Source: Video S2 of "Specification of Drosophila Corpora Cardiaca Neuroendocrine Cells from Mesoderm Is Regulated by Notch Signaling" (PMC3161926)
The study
The authors examine how the corpora cardiaca (CC), neuroendocrine cells that help control sugar balance in Drosophila, are formed in the embryo. They use mutants, reporter genes, lineage tracing and live imaging, and test what Notch signalling does in this process.

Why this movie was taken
It is the Notch mutant counterpart of a wild-type movie (Video S1). A living Notch mutant embryo carries glass5.2-RHS, a red fluorescent protein sent to the nucleus and driven by the glass enhancer; glass is the earliest known marker of CC precursors, but is also expressed in larval eye precursors and brain primordia. Single greyscale panel, dorsal view of the head. Embryos were mounted at stage 7 or 8 and imaged by widefield fluorescence; each frame is a projection of a Z-stack (35 planes, 1 µm apart), taken every 2 min. There is no clock or scale bar, and the start time of this clip is not stated.

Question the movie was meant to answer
When and where do glass reporter-positive nuclei appear in a Notch mutant head, and how does each new one arise?

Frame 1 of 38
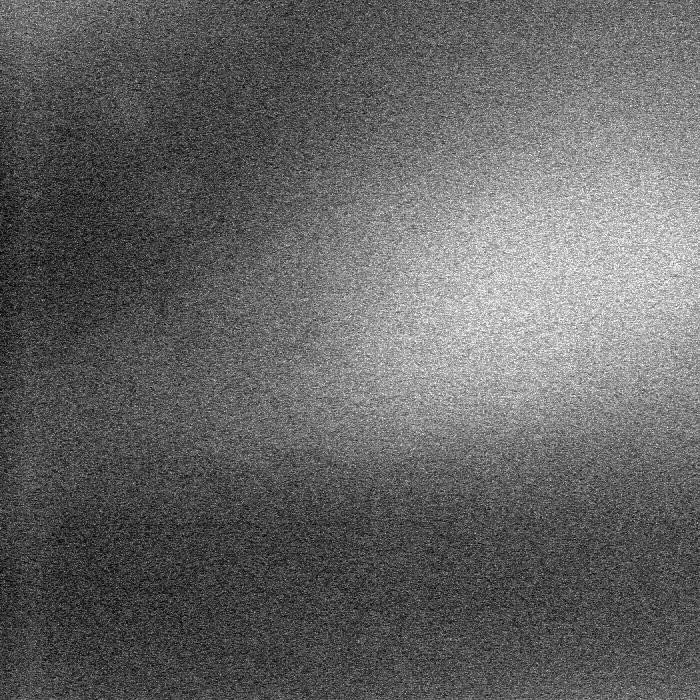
The corpora cardiaca are small endocrine clusters that, in the larva, release adipokinetic hormone, a glucagon-like peptide that mobilises fat body stores when circulating sugar falls. Their precursors arise in the embryonic head as a single pair by stage 10, from either mesoderm or neuroectoderm (PMC8733639), and glass is the earliest known marker of that fate. Here the glass enhancer drives a nuclear red fluorescent protein, so each committed cell should eventually show as a discrete bright nucleus. Fluorescence will lag behind enhancer activation, because the protein must be made, folded and imported.

In many Drosophila tissues, a cell adopting a fate presents Delta to its neighbours, and Notch activation in them blocks the same choice. Removing Notch tests whether such restraint limits the CC precursors. If it does, extra positive nuclei should appear, either because more cells switch on glass independently or because founders divide more; tracking each nucleus back to its first appearance can separate these. Position will matter too, since eye precursors and brain primordia also use this enhancer.

For now, no cell shows a resolved reporter-positive nucleus. Two very faint, blurred patches lie on one side of the head, barely above noise, beside a broad glow that is probably out-of-focus yolk autofluorescence. They could be cells just starting to accumulate reporter, so fate choice may already have begun.

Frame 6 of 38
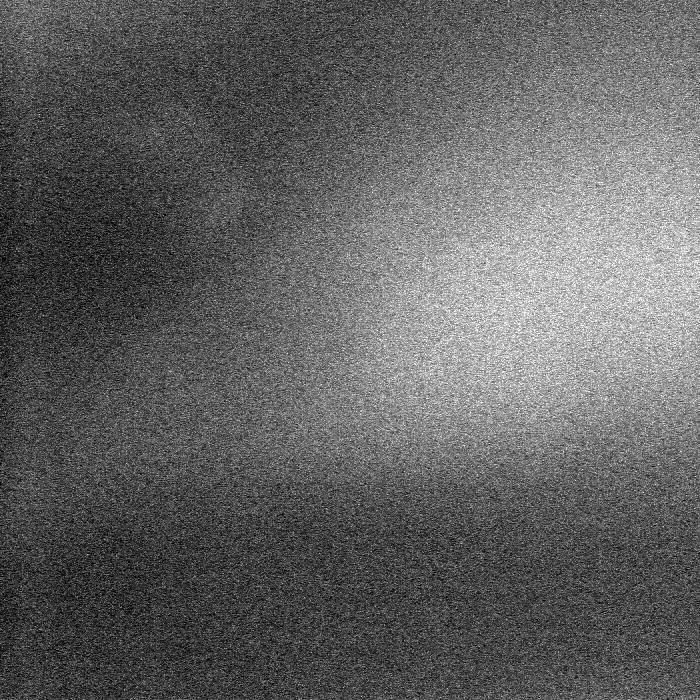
The head still has no discrete reporter-positive nucleus after about 10 minutes, so glass-driven protein has not built up enough to mark any individual cell. Tissue is moving, though: at the edge of the dim region facing the yolk glow, the two faint, blurred patches shift toward the glow and stand out slightly more by the end. They persist from frame to frame and move together, so they are unlikely to be noise.

The patches might be early glass-expressing cells whose nuclei are too weak or too far out of focus to resolve, or merely autofluorescent tissue or yolk being displaced. The broad glow recedes slightly as well, which fits bulk movement, probably gastrulation and head morphogenesis carrying cells and yolk together. If the patches are reporter, they should sharpen into nuclei; for now, neither their number nor their origin can be read.

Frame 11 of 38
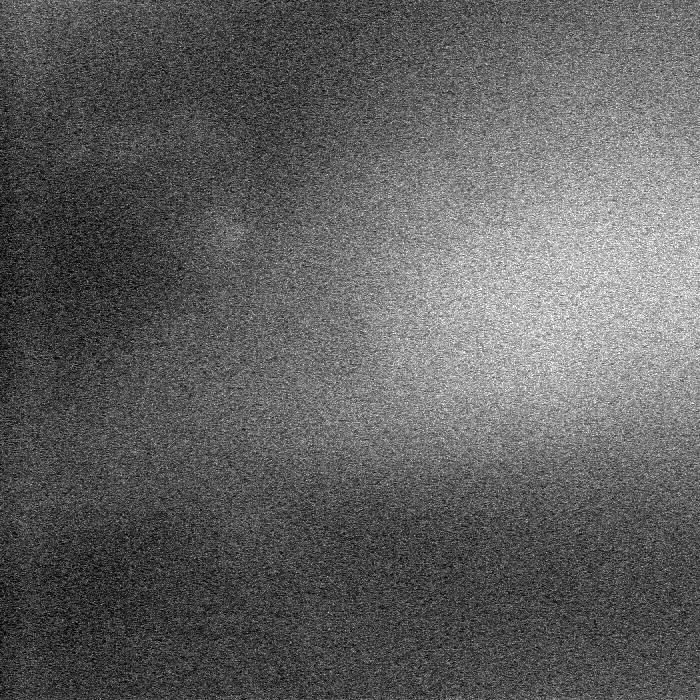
The patch nearer the yolk now looks more like a cell or small group of cells accumulating glass-driven protein. It has drawn in from a diffuse smear to a smaller spot about twice as bright as ten minutes ago, as expected if imported reporter is concentrating in one or a few nuclei. Much of the gain comes in the latest frame, however, and no nuclear outline is resolved, so a nucleus rising into better focus would look the same.

The other patch is not one mass. In the last few minutes it separates into about three very weak spots, a row running away from the yolk. None is seen to split from another, so they may be separate cells switching on the enhancer that were previously too faint or blurred to tell apart.

Over these 10 minutes the compact patch shifts mainly toward the probable midline while the yolk glow retreats a little, so head tissue is probably still being carried by morphogenesis. A barely detectable brightening on the opposite side of the glow could be a bilateral counterpart, but it needs to persist. No division is visible, and whether these cells are CC, eye or brain precursors remains open.

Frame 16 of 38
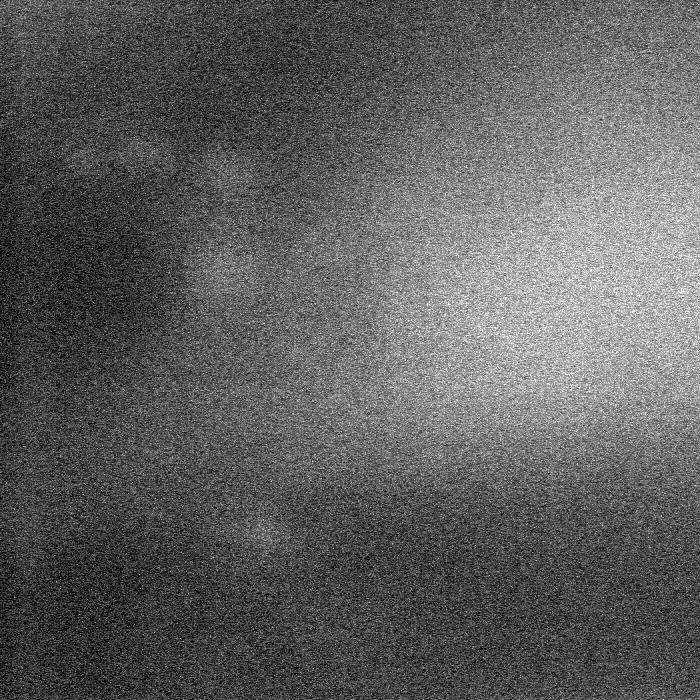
More head cells are now accumulating glass-driven protein, on both sides of the embryo. Lateral to the compact patch, the three weak spots of the row nearly double in strength over ten minutes. Each can be followed from its earlier position and none is seen to split from another, which favours separate cells or small groups switching on the enhancer independently, though earlier divisions below detection remain possible.

The compact patch brightens through most of the interval while moving toward the midline, then dims slightly and spreads at the end, probably by leaving focus; a division cannot be excluded. The outer two row members barely move, but the yolk-side one travels toward the midline behind the patch, as if morphogenesis carries that end of the tissue most. Across the midline, the suspected counterpart has persisted and tightened, supporting paired expression. It lags, perhaps because the embryo is tilted. Fate and true nuclear number remain unresolved.

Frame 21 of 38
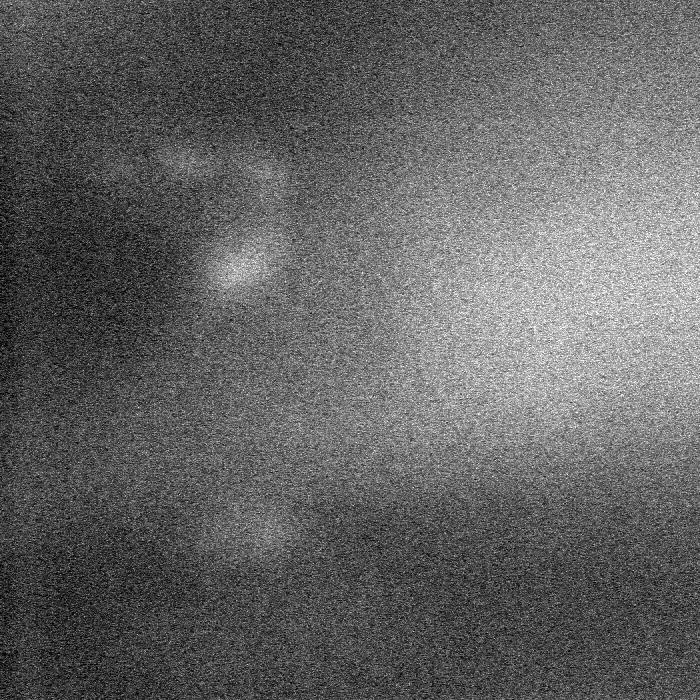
The cells of the compact patch now carry the strongest glass-driven signal in the head, probably because reporter protein keeps accumulating and entering their nuclei. The patch recovers from its earlier dimming and climbs unevenly, with more than half of the gain in the last two minutes. It tightens at the same moment and the middle row member brightens with it, so part of that step is probably these cells coming into better focus. The patch ends as an oblique, elongated signal with a shoulder on its lateral, yolk-facing side, so it may hold more than one nucleus.

How a second nucleus would arise is unclear. Division is possible, since a nuclear protein disperses when the envelope breaks down and is re-imported afterwards, but neither mitosis nor separating daughters is resolved. A neighbouring cell switching on glass, or cells returning to focus, would look similar.

The lateral row shifts toward the yolk, and its nearest member stretches into a faint hook reaching toward the patch, while the patch's midline drift stalls. Their centres stay about as far apart as before, so the groups are not visibly merging. Across the midline, the counterpart broadens into a double-lobed signal, strengthening the case for paired expression, though its brightness slips back at the end.

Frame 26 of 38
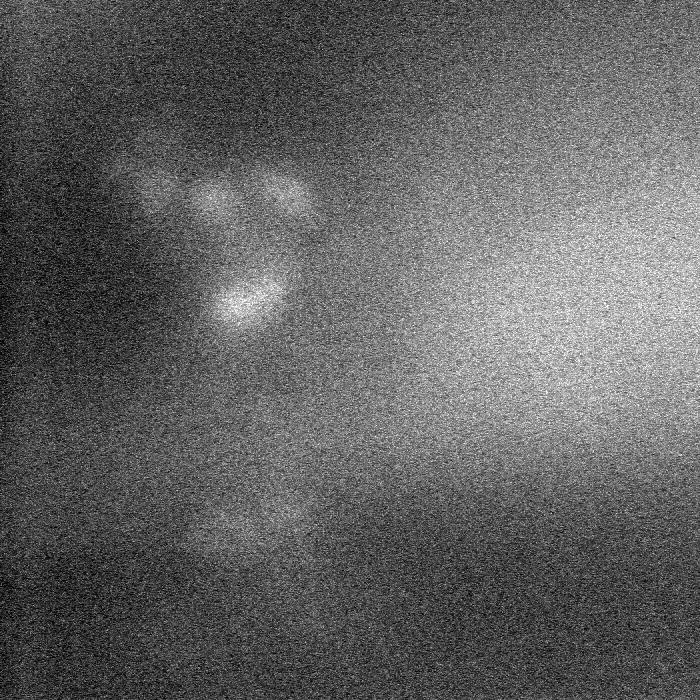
Glass-driven protein is accumulating in several head cell groups in parallel. The three row members all strengthen and tighten into separate, nucleus-like signals, the yolk-side one turning from a faint hook into a compact oval. Each can be followed from its earlier weak spot and none is seen to split off another, so the row still favours independent enhancer activation, the pattern expected if Notch normally restrains neighbours. In the wild-type counterpart movie each side of the head shows only one or two nucleus-sized signals, so these cells look supernumerary, though the two embryos may not be stage-matched. A faint haze lateral to the outermost member may be another cell starting up.

The compact patch brightens as an oblique bar, nearly twice as long as wide, which could be two touching nuclei, but it does not lengthen and no daughters separate.

Row and patch shift toward the midline, and the row also slides toward the yolk past the patch while its members keep their spacing. The row therefore seems to move as one piece of tissue, partly independent of the patch. The contralateral counterpart stays two-lobed without clear brightening, perhaps because it lies deeper.

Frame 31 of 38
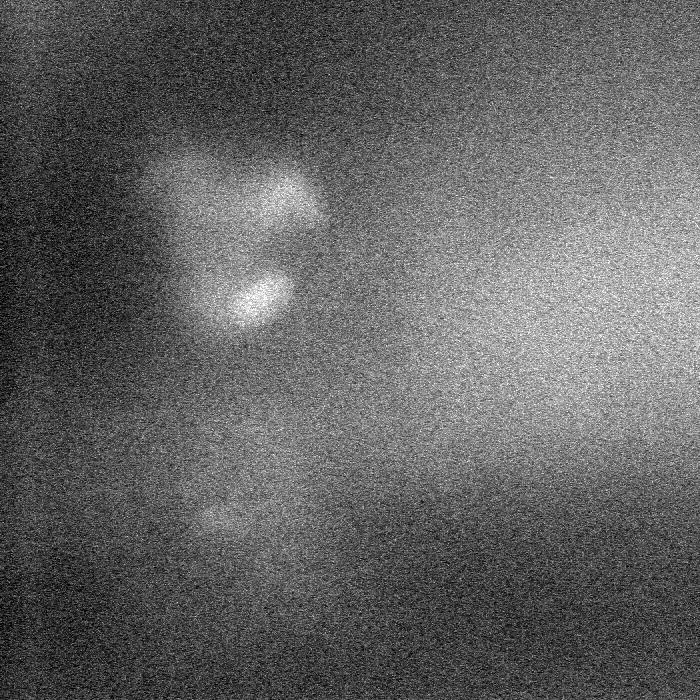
The outer and middle row cells abruptly lose their discrete nuclear signal, and glass-driven protein then fills a continuous field linking the row to the compact patch. The loss takes only about two minutes; haze builds between and anterior to the groups over the next six, including against the patch's anterior side. Total signal from the row rises gradually through the change, with no drop and no sudden jump, so the reporter seems to be redistributed rather than destroyed.

Mitosis would explain this: envelope breakdown releases nuclear reporter into the cytoplasm, and in the gastrulating wild-type head, cells divide in local domains, often as a wave (PMC9262390). New expression in neighbouring cells probably contributes to the wider, stronger haze, but would not erase existing nuclei. Those cells may instead have sunk out of focus; the patch stays sharp and the yolk-side row member brightens, so focus is not lost everywhere. No daughter nuclei have re-formed, so division is not shown.

The patch narrows, then shortens into one compact oval, with no two nuclei resolved in it. Across the midline, the two-lobed signal shrinks to one faint spot amid broader haze, perhaps a similar, weaker change. Nuclei can no longer be counted reliably.

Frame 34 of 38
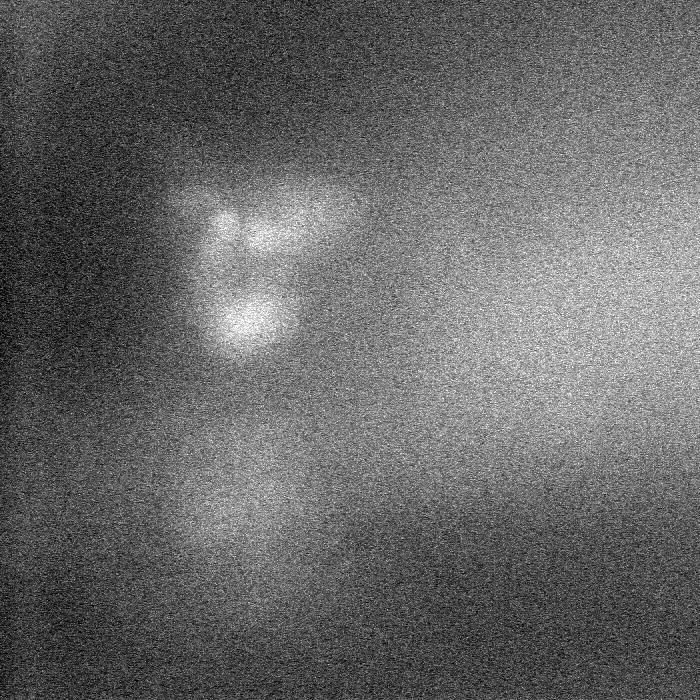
Some glass-positive cells are resolving again as individual nuclei. Where the middle row member lost its outline about ten minutes ago, allowing for tissue drift, brighter points emerge and by the end form two small, neighbouring signals, one distinctly round. Each is only about two-thirds as wide as the earlier middle signal. They could be daughters: envelope breakdown followed by re-import would explain one larger nucleus giving way to haze and then a close pair of smaller ones, so division now has more support. But the cell cannot be followed through the haze and no spindle or separating pair is seen, so two independently expressing cells rising into focus fits too.

The yolk-side row member does the opposite, spreading into a broad haze within a few minutes, roughly ten minutes after its neighbours did, while the compact patch swells and rounds as it drifts toward the midline. Mitotic release of reporter or sinking out of focus could cause either change. Across the midline, the faint spot disappears into a broader, brighter haze, supporting expanding expression there but adding no countable nuclei.

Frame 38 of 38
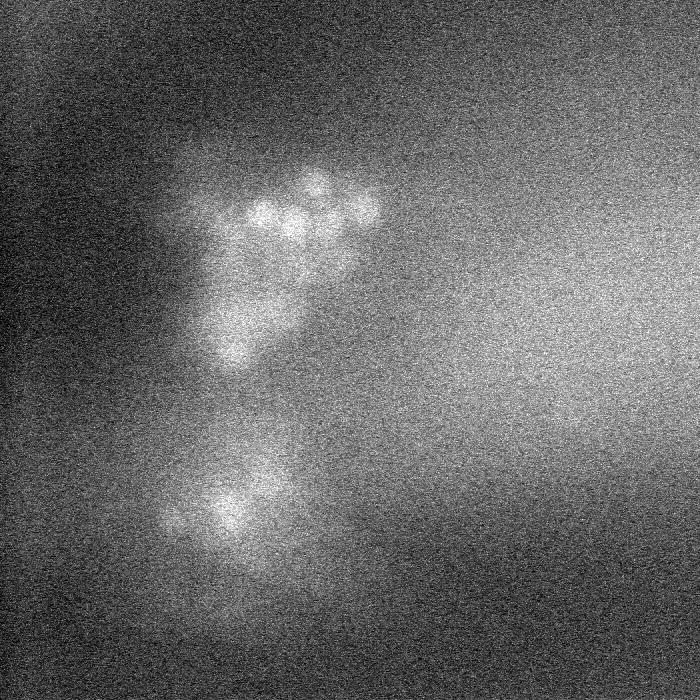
Many glass-positive cells in the lateral group now show as separate nuclei, so this part of the mutant head holds a cluster rather than a few founders. The neighbouring pair does not move apart as it shifts toward the yolk, so no ongoing separation is seen. A third nucleus sharpens beside it from the haze left by the yolk-side row member, and in the final two minutes the group reaches about five clear nuclei, with fainter ones toward the compact patch. Three of the five lie where that member dispersed about ten minutes earlier, the same delay as at the pair's site.

Two sites dispersing and re-forming nuclei with the same lag fits a wave of division, but three nuclei are more than one dividing cell would give, so that member held several cells or new cells joined it. No parent or splitting pair can be followed. The contralateral haze yields one bright and a few weaker spots at almost the same time, which could mean matched division timing or simply better focus on both sides.

The compact patch dims and spreads into a wedge with a small bright point at its midline end, probably several cells that earlier looked like one mass. In the wild-type counterpart, which runs equally long, each side of the head ends with only two nuclei. The mutant therefore has more positive cells, if the stages are comparable, but their CC, eye or brain identity remains unresolved.

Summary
In many Drosophila tissues, Notch signalling stops neighbours of a committed cell from adopting the same fate. Loss of Notch could therefore let more head cells become CC precursors, and the nuclear glass reporter shows expressing cells after a delay for protein build-up. In this mutant, two faint patches but no resolved nucleus were present at the start. By about 20 min one had become a compact spot and the other a row of about three very weak spots, and by 30 min a faint counterpart had joined them across the midline. These groups brightened through 40–50 min while tissue movement carried them toward the midline and the row also toward the yolk. At 52–54 min the outer and middle row cells lost their nuclear outlines and haze filled the tissue between row and patch, probably through release of reporter during mitosis, with new expression adding to it. Individual nuclei re-emerged from about 64–66 min. By 74 min the lateral group held about five clear nuclei plus fainter ones, and the opposite side held one bright and several weaker spots.

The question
The movie answers this partly. When and where are fairly clear: positive cells appear bilaterally in the head, as a compact patch and a lateral row (faint from frame 1, distinct by frame 11), then a contralateral signal (frames 14–16), then diffuse signal across the tissue between row and patch (frames 28–31), and finally a multinuclear cluster (frame 38). How each arises is not settled. Row members strengthened individually without any seen to split (frames 11–26), favouring independent enhancer activation. The later, smaller nuclei emerged from haze at the sites of vanished row members (frames 33–38), which suggests division, but no parent nucleus was followed into daughters and refocusing remains possible. The wild-type movie, equally long, shows one or two nucleus-sized signals per side and ends with two, so the mutant has an excess if stages are comparable. CC identity cannot be judged from either movie.

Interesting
1. Row cells lost discrete nuclear signal in sequence, the outer and middle ones at 52–54 min and the yolk-side one at 62–64 min, and smaller nuclei emerged at the middle and yolk-side sites about 10 min after each loss. This could be a local mitotic wave on top of independent enhancer activation, although cells changing depth would look similar. Confidence is moderate. Imaging histone-GFP and a nuclear envelope marker with the reporter, by confocal or light-sheet microscopy, would test it.

2. The compact patch and the lateral row were separate from the start, the patch was brighter for much of the movie, and the row slid toward the yolk past it. The wild-type head shows one small group on each side and no such row. The row may be extra CC precursors, or eye or brain precursors expanded without Notch. Confidence is moderate for separate groups, low for different fates. Photoconverting each group and later staining for adipokinetic hormone and for eye and brain markers would tell.

3. The contralateral group lagged and stayed dimmer, yet resolved spots at almost the same time as the lateral group. The wild-type embryo also has one dimmer side, so tilt or depth is the likeliest cause and a Notch effect on left–right timing is not needed. Confidence in a biological cause is low. Measuring onset on both sides in many level-mounted mutant and wild-type embryos would separate these.

